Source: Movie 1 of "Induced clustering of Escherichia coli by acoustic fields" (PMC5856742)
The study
The authors place suspensions of motile E. coli in a sealed, thin resonator chamber (about 370 µm high) between an emission plate driven by a piezo transducer and a quartz reflector. A continuous 2.1 MHz, 20 Vpp signal sets up an ultrasonic standing wave with one nodal plane at about mid-height (185 µm). They film how the bacteria are distributed with the field on or off.

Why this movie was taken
It is the basic recording of what happens when the field is applied to a free suspension. The cells are RP437 carrying pZA3R-YFP, wild type for chemotaxis, in a motility buffer that keeps them swimming but prevents division. Single grey-scale panel, seen through the reflector with a reflection microscope; bright specks are bacteria (the paper does not say whether the signal is YFP fluorescence). An opening label reads "Bacteria in the acoustic trap (Field off)". Recorded at 30 frames/s; playback speed is not stated and no clock is visible in the frames supplied. Scale bar 100 µm.

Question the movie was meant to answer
Does the distribution or movement of the bacteria change when the acoustic field is applied, and if so how, where and how fast?

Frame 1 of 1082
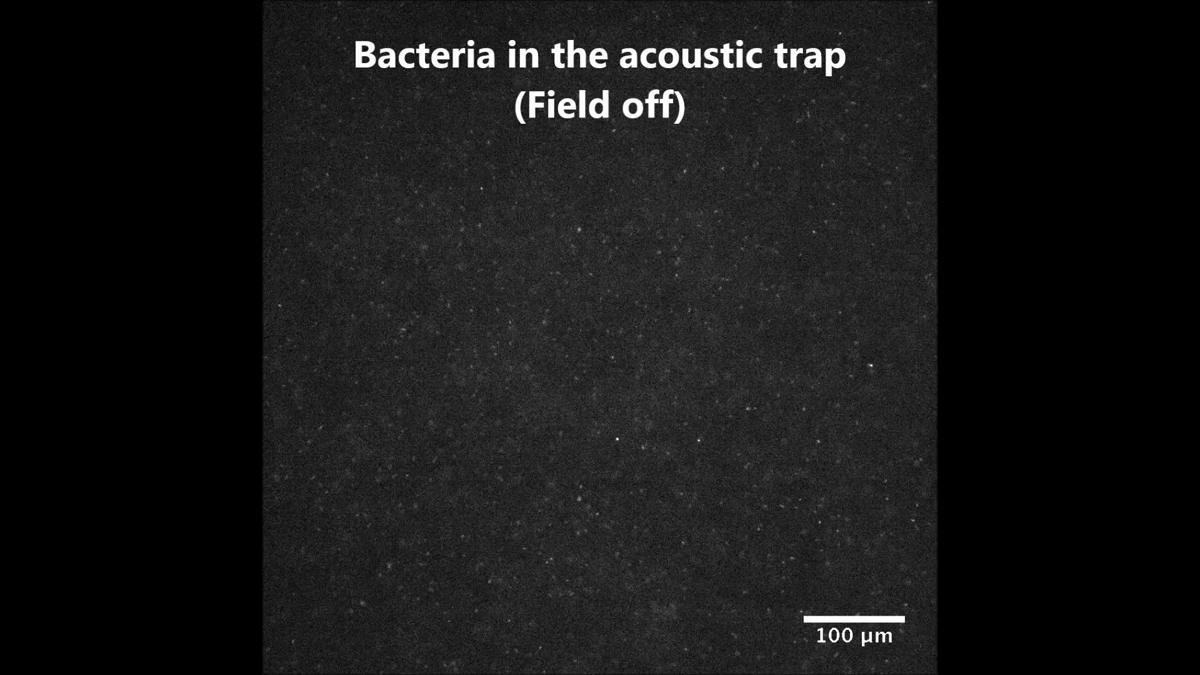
Each speck is probably a single E. coli cell or a small group, suspended in a chamber far deeper than the cell is long. Wild-type RP437 swims by turning a bundle of helical flagella with motors driven by the proton gradient. In other work such cells run at roughly 20 µm/s for about a second, then tumble when CheY-P makes motors reverse, and so pick a new direction. Without a chemical gradient this random walk spreads a population evenly. The buffer prevents division, so any later local rise in cell number should come from cells moving in, not from growth.

The experiment sets this self-driven spreading against sound. Cells are slightly denser and less compressible than the buffer, so the standing wave should push them toward the mid-height pressure node, and weaker lateral forces could gather them within that plane. Radiation force scales with cell volume, so it is small for a bacterium, and thrust may let swimmers resist it.

With the field off, the population is dispersed: faint cells lie across the whole field with no dense cluster or empty zone, and the many blurred specks are probably cells above or below focus. The few brightest could be well-focused cells, stuck cells or debris. One frame cannot show whether the cells are swimming.

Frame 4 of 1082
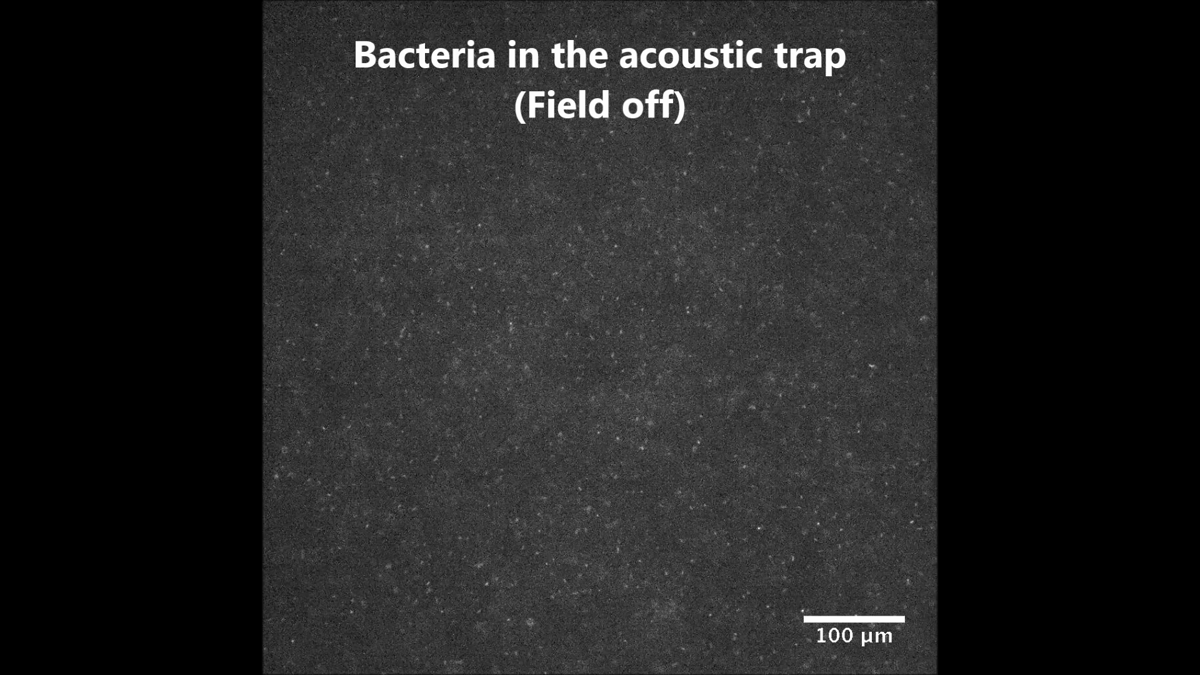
The bacteria remain dispersed, as expected for a population with no acoustic force gathering it: no cluster, band or depleted zone has formed. The whole field brightens evenly, background included, which is probably a video fade-in or exposure change, so the extra visible specks are not evidence that cells have arrived.

Individual specks do not all behave alike. A few bright ones and one diffuse patch keep nearly the same position, so these may be cells stuck to a chamber wall, debris or slow cells. Many of the faint ones cannot be matched from one frame to the next, which would fit swimmers crossing the focal plane, but noise and the changing brightness could produce the same effect. If these frames play at the recording rate, they span only about 0.1 s, during which a cell running at 20 µm/s would move about 2 µm, roughly its own length. Swimming is therefore plausible but not yet shown.

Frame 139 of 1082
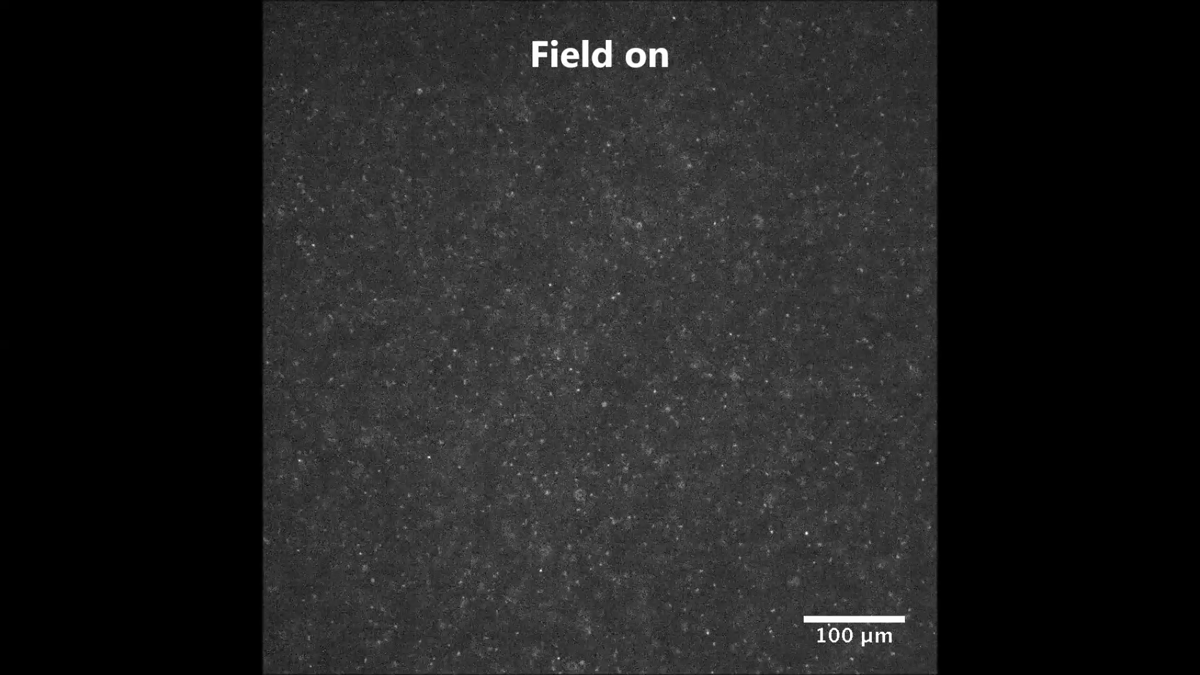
Sound sets the whole population moving as soon as it comes on, although no cluster or emptied zone has formed yet. With the field off, cells travel independently: those that can be followed cover a median of about 15 µm/s in mixed directions, with no shared drift, as expected for swimming *E. coli*. That speed also makes real-time playback likely. The specks I suggested might be stuck are no longer recognisable, so most were probably swimmers.

Within a few frames of the switch, neighbouring cells move together, fanning outward from one region of the field at roughly 80–120 µm/s. In other work *E. coli* swim at about 14–40 µm/s (PMC4659942), and swimmers would not share a direction, so fluid set moving by the sound (acoustic streaming) is probably carrying them. The fan shape would fit fluid entering this plane from above or below and spreading, but depth is not recorded.

Sharp points also begin to multiply while total brightness does not rise, consistent with the axial radiation force bringing cells toward the mid-height node. A focus shift could sharpen cells too, but could not sweep them across the field this far. If playback is real time, sound has acted for about 0.9 s.

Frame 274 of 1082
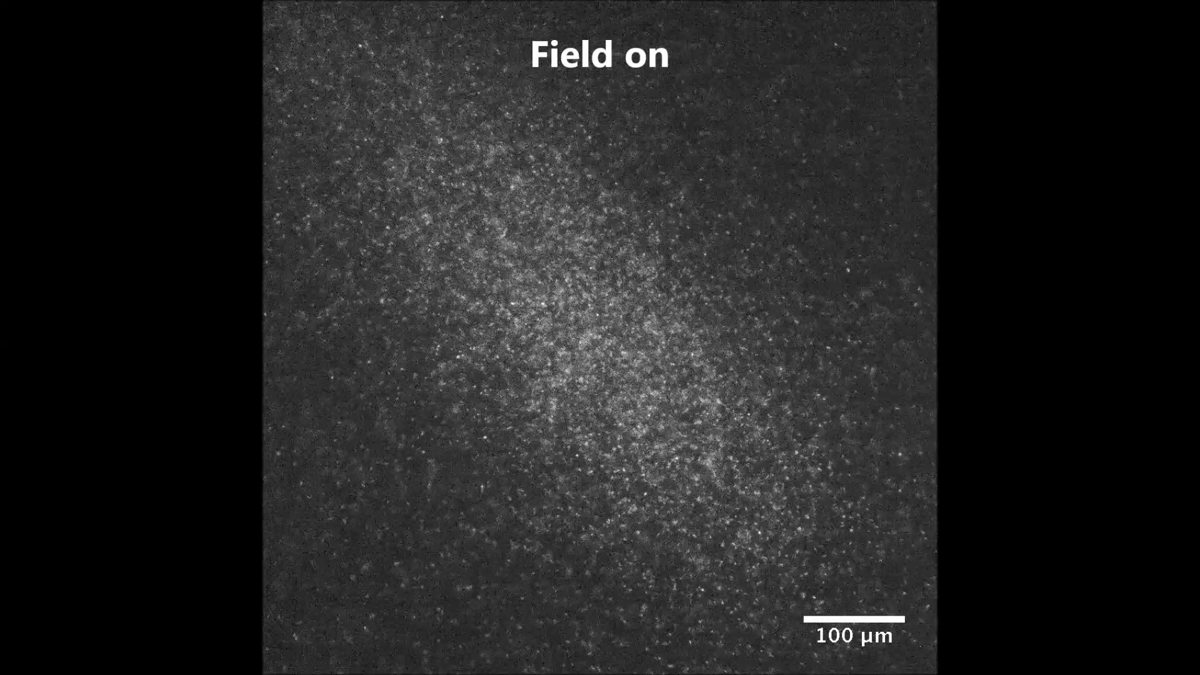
The moving population reorganises, and a loose, elongated band condenses from it. The outward fan gives way to a shared drift of roughly 50 µm/s, then to two counter-turning loops: cells on both flanks travel one way along the future band at about 50–70 µm/s, while cells in the middle travel back at about 40 µm/s. Meanwhile sharp points roughly double across the field. Cell numbers then fall on both flanks as the middle grows denser, a paired loss and gain that shows net movement into the band and argues against a focus shift alone.

The closed loops point to streaming, because a steady force that only pulls cells toward low-energy regions cannot drive them round in circles. In other work, drag from streaming grows with particle radius but radiation force with its cube, so small particles are easily carried (PMC7089712). Circulation alone would not concentrate cells, however. Lateral radiation force could draw them together, or the axial force could hold them at the node while converging fluid escapes vertically; this movie does not separate these.

If playback is real time, this took about 4.5 s. Run-and-tumble swimming alone would spread cells only tens of micrometres, and attraction to a chemical signal seems too slow. The crowd remains a loose cloud of separate specks.

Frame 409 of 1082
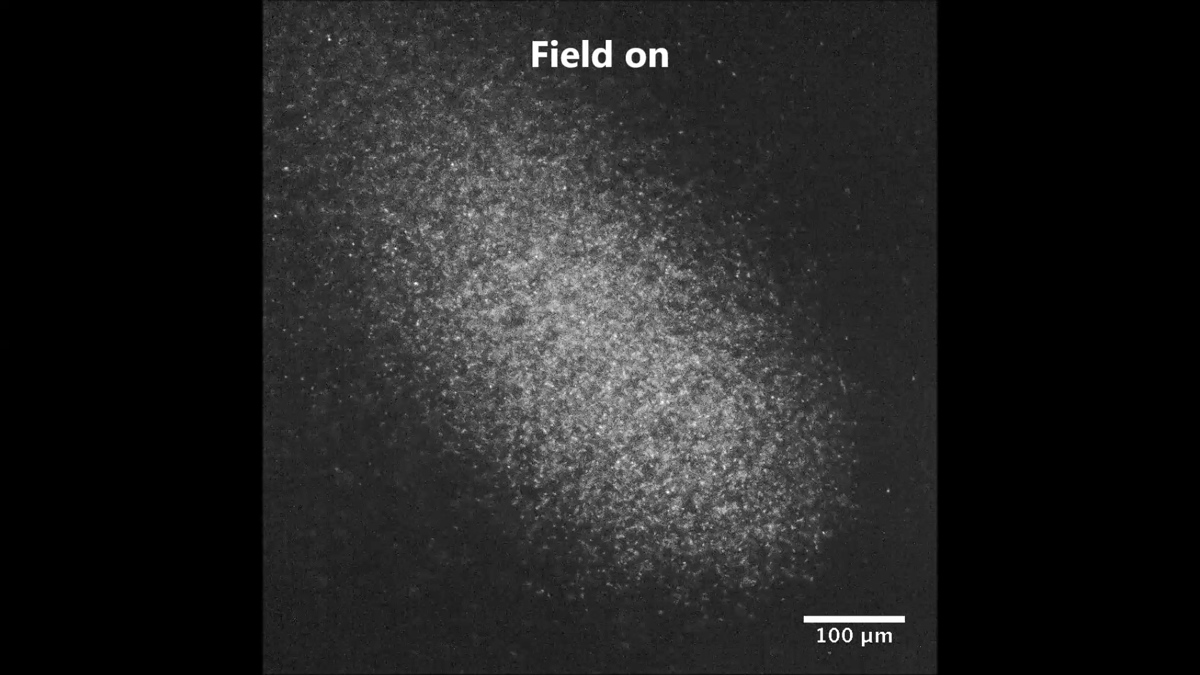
The sound field is now confining the population lengthwise as well as across the band, turning an open streak into a rounded, elongated cloud. The flanks, still sprinkled with cells at the start, become almost empty, and cells withdraw from beyond one end, leaving a blunt edge there. The opposite end still trails off in loose cells, so gathering is incomplete or the trap extends out of view. Crosswise focusing led and lengthwise focusing followed, which suggests that gathering is steeper across the band than along it.

The two loops now wrap around the cloud. Cells at the blunt end turn outward and run back along both flanks at about 30–120 µm/s, faster farther out; near the trailing end cells turn inward, and the interior drifts slowly, at about 5–45 µm/s, back toward the blunt end. The clear outline is therefore a moving rim, with cells passing along it.

As cells accumulate, the cloud broadens from about 190 to 240 µm across instead of shrinking to a tight core, and its outline changes less late in the interval, about 10 s after switch-on if playback is real time. Swimming outward against an inward force, stirring by the flow, and overlap of cells in depth could each keep it broad. Rim cells can be followed from frame to frame, but paths inside the crowd remain short and tangled.

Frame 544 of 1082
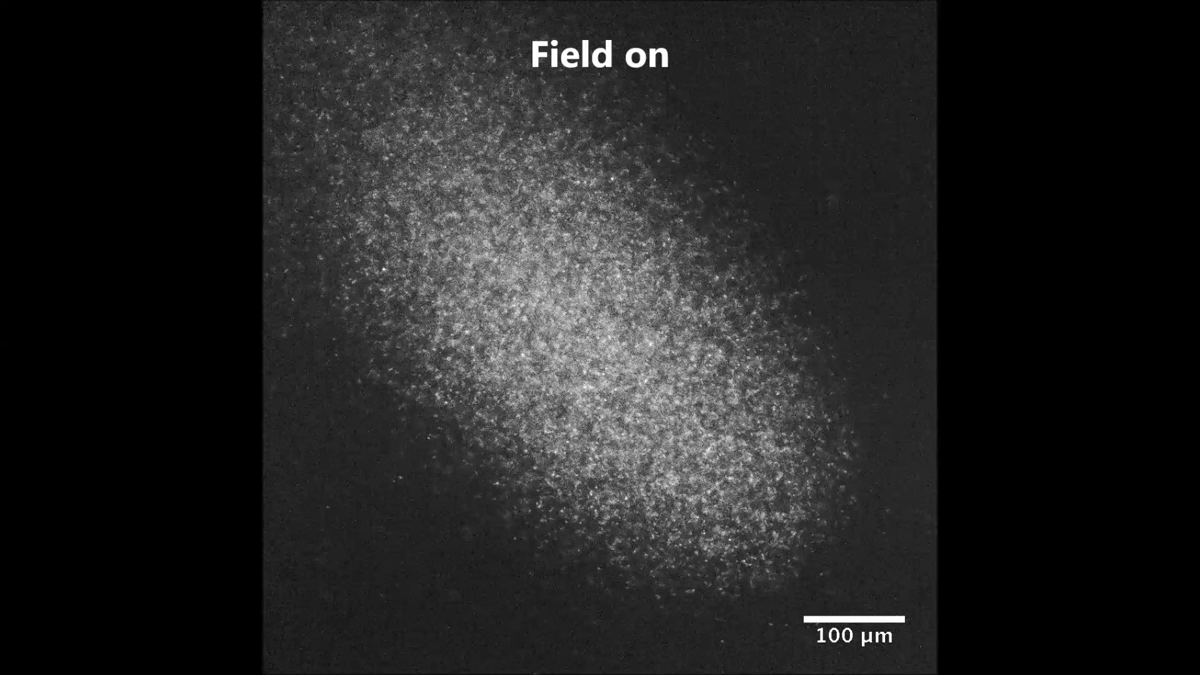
The trap is now mostly holding its population rather than gathering it, while a few last cells are still being drawn in. The blunt end stays within a few micrometres over about 4.5 s, if playback is real time, and the flanks hardly move. At the opposite end the adjoining part of the cloud keeps filling, while the loose tail beyond it neither drains nor grows much. That fits cells passing through the tail, with the trap continuing out of view.

The steady outline conceals a standing circulation. Along both flanks, rim cells stream from the blunt end toward the trailing end at about 20–120 µm/s, faster farther out, while the interior drifts back at about 10–35 µm/s. This paired pattern supports sound-driven flow, and it continually recycles cells between rim and interior.

Cells also move individually. Inside the crowd the fine pattern is almost completely replaced within about 0.2 s, and the spread of displacements corresponds to about 17 µm/s along each axis, close to the 13 µm/s or so measured before the sound came on. The trapped bacteria are therefore probably still swimming, although shear and movement in depth add to the spread. Whether thrust or stirring keeps the cloud broad cannot be decided here, without a non-motile control.

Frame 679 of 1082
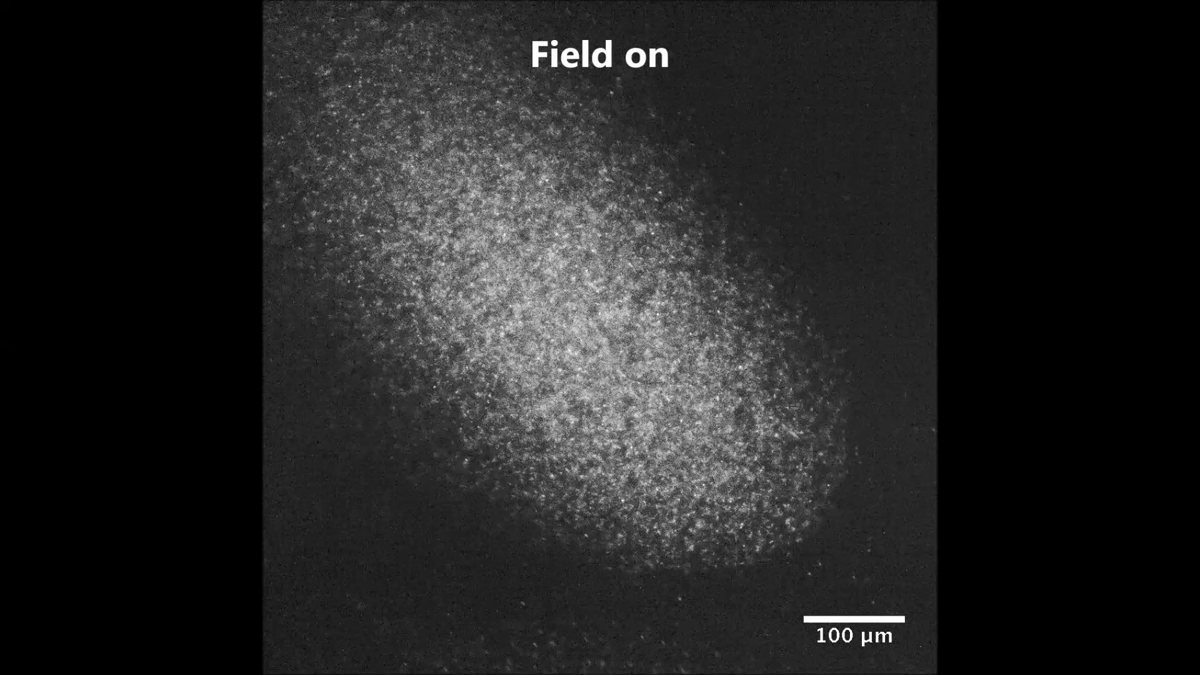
The trap still holds a broad crowd of bacteria, but the circulation around it is strengthening. For most of the interval the core, flanks and blunt end stay in nearly the same place while the fine pattern of cells inside keeps changing. The trailing end gains cells out to the edge of view, so the trap probably continues there and exchanges cells with the part we see.

Late in the interval, cells on the outer rim speed up: at matching places on the flanks the stream rises from roughly 100 to 130–150 µm/s. The blunt end, which faces into that stream, draws back about 10–20 µm, mostly in the last second if playback is real time. A stronger sound-driven flow pushing on this end could explain both changes; a small shift in the force pattern is another possibility, but a stage shift would not speed up the rim.

A sparse group of fast-moving cells also appears well beyond the blunt end, across the cleared gap. They could be new arrivals or escapees; no path yet links them to the cloud.

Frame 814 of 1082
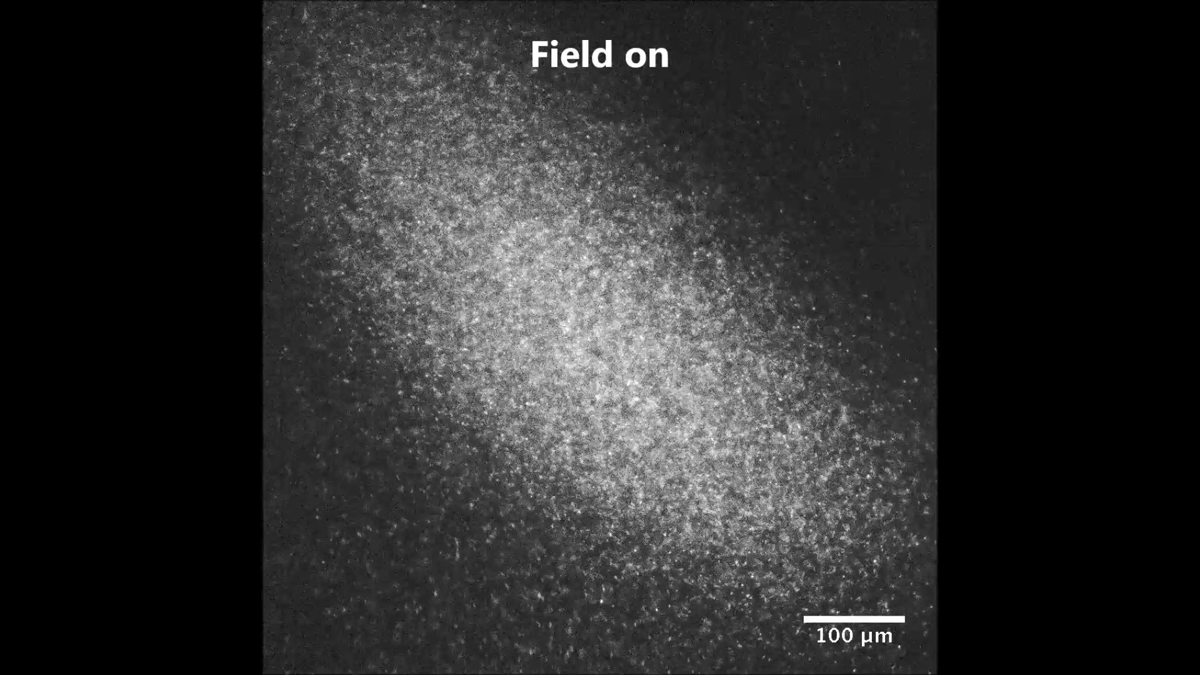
A fresh supply of bacteria is carried to the trap and partly absorbed. The sparse group arrives as a broad front while the blunt end is still sharp and drawing back, and the two then merge, so these are new arrivals rather than escapees. If playback is real time, the front crosses about 110 µm in roughly half a second, near 200 µm/s and several times typical *E. coli* swimming speed. Its cells travel in parallel with the stream already running along the flanks, which reaches about 150–190 µm/s. Flow is therefore almost certainly delivering them, probably a surge of the same sound-driven circulation, and it could also have pushed the cloud's edge back.

Once the gap closes, the dense crowd lengthens by about 90 µm into the invaded region and the blunt end becomes a graded taper. One flank stays sprinkled with cells that keep streaming past the cloud, so supply continues after the first front. Interior cells still drift slowly the other way, as before, so the two-loop pattern survives the surge. Some newcomers are captured into the cloud while others are swept on along its rim.

The blunt end was therefore not a fixed trap boundary. A weakened field could loosen the edge, but would not explain a faster stream and a front arriving from outside.

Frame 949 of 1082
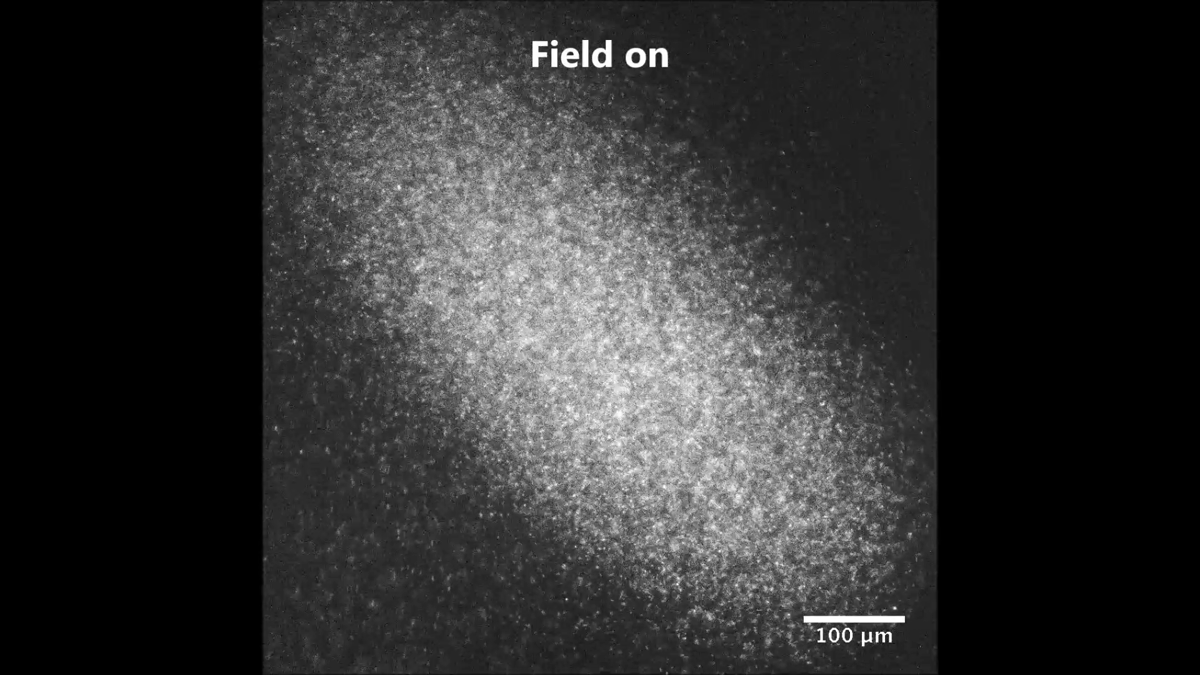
The trap is absorbing the newcomers, and the cloud has rebuilt a broad, rounded end in the region that had been a loose taper. That end fills steadily through the interval, if playback is real time. The zone beside it clears partly in the first 2 s or so, but farther along the sprinkled flank cell numbers hardly fall. This fits continued supply: cells there are still running along the cloud in a stream of roughly 130–180 µm/s, slowing toward the end of the interval, so those captured are being replaced. Continued growth of the dense region argues against a lasting loss of field strength.

The enlarged crowd still does not collapse into a compact core; it widens slightly as it gains cells. Its interior keeps drifting slowly against the direction of the rim stream, and its fine pattern keeps changing, consistent with swimmers that are also being stirred. Its margins remain diffuse. Most of the specks on the sprinkled flank are moving with the stream, so they are uncaptured cells in transit rather than a stationary remainder.

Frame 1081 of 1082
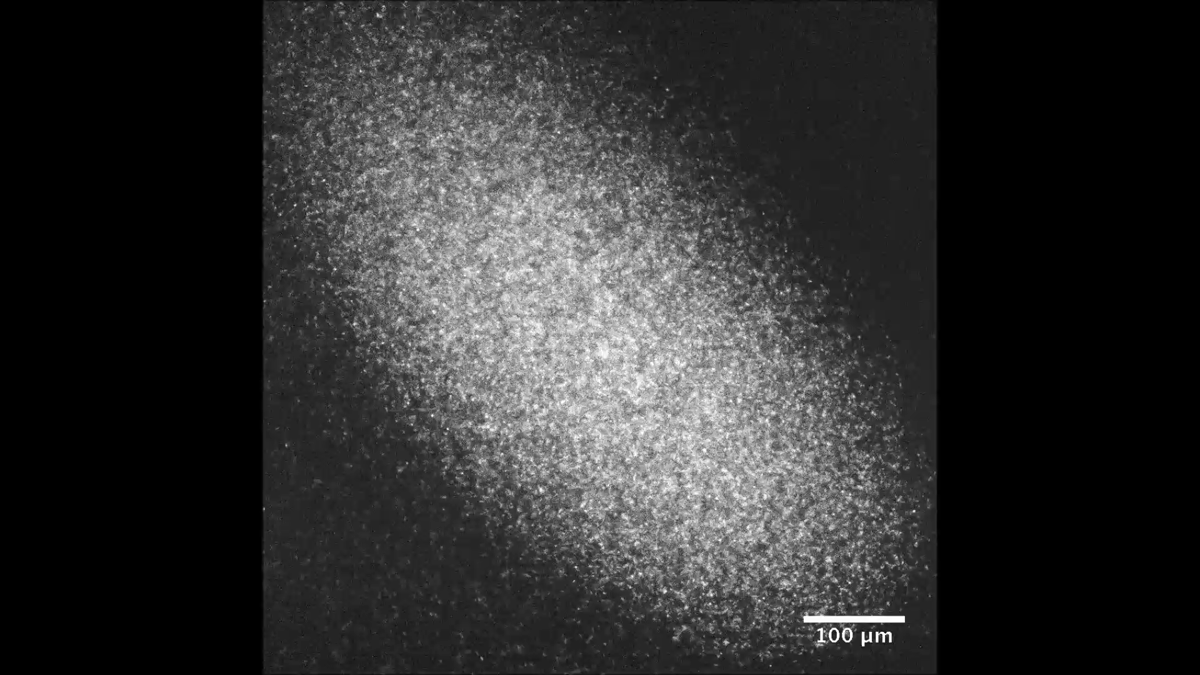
The trap takes up part of the remaining influx and then mostly holds it. The sprinkled flank loses about half of its extra cells in roughly the first 2 s, if playback is real time, while the neighbouring end of the cloud stays full and rounded. A thinner stream of cells continues along that flank afterward, so supply has slowed but not stopped. The outline then changes little.

The crowd still does not collapse into a compact core. Its cells blur into a haze over less than a second, then within about 0.3 s become sharper than before. Total brightness is unchanged and the whole cloud is affected together, so refocusing is the likely reason, though a shared shift in depth is possible.

The "Field on" label disappears partway through, but the sound has probably not been switched off. Rim cells keep streaming along both flanks at roughly 40–115 µm/s, the interior still drifts back, and the cloud's width and density barely change over the remaining 2.3 s. In another movie of this study, the same kind of circulation stops within about half a second of switch-off, and the cloud begins to spread.

Overall, sound gathers motile cells within seconds into a loose, refillable crowd that circulates while its cells probably keep swimming. The balance of swimming, flow and radiation force remains unresolved without a non-motile control.

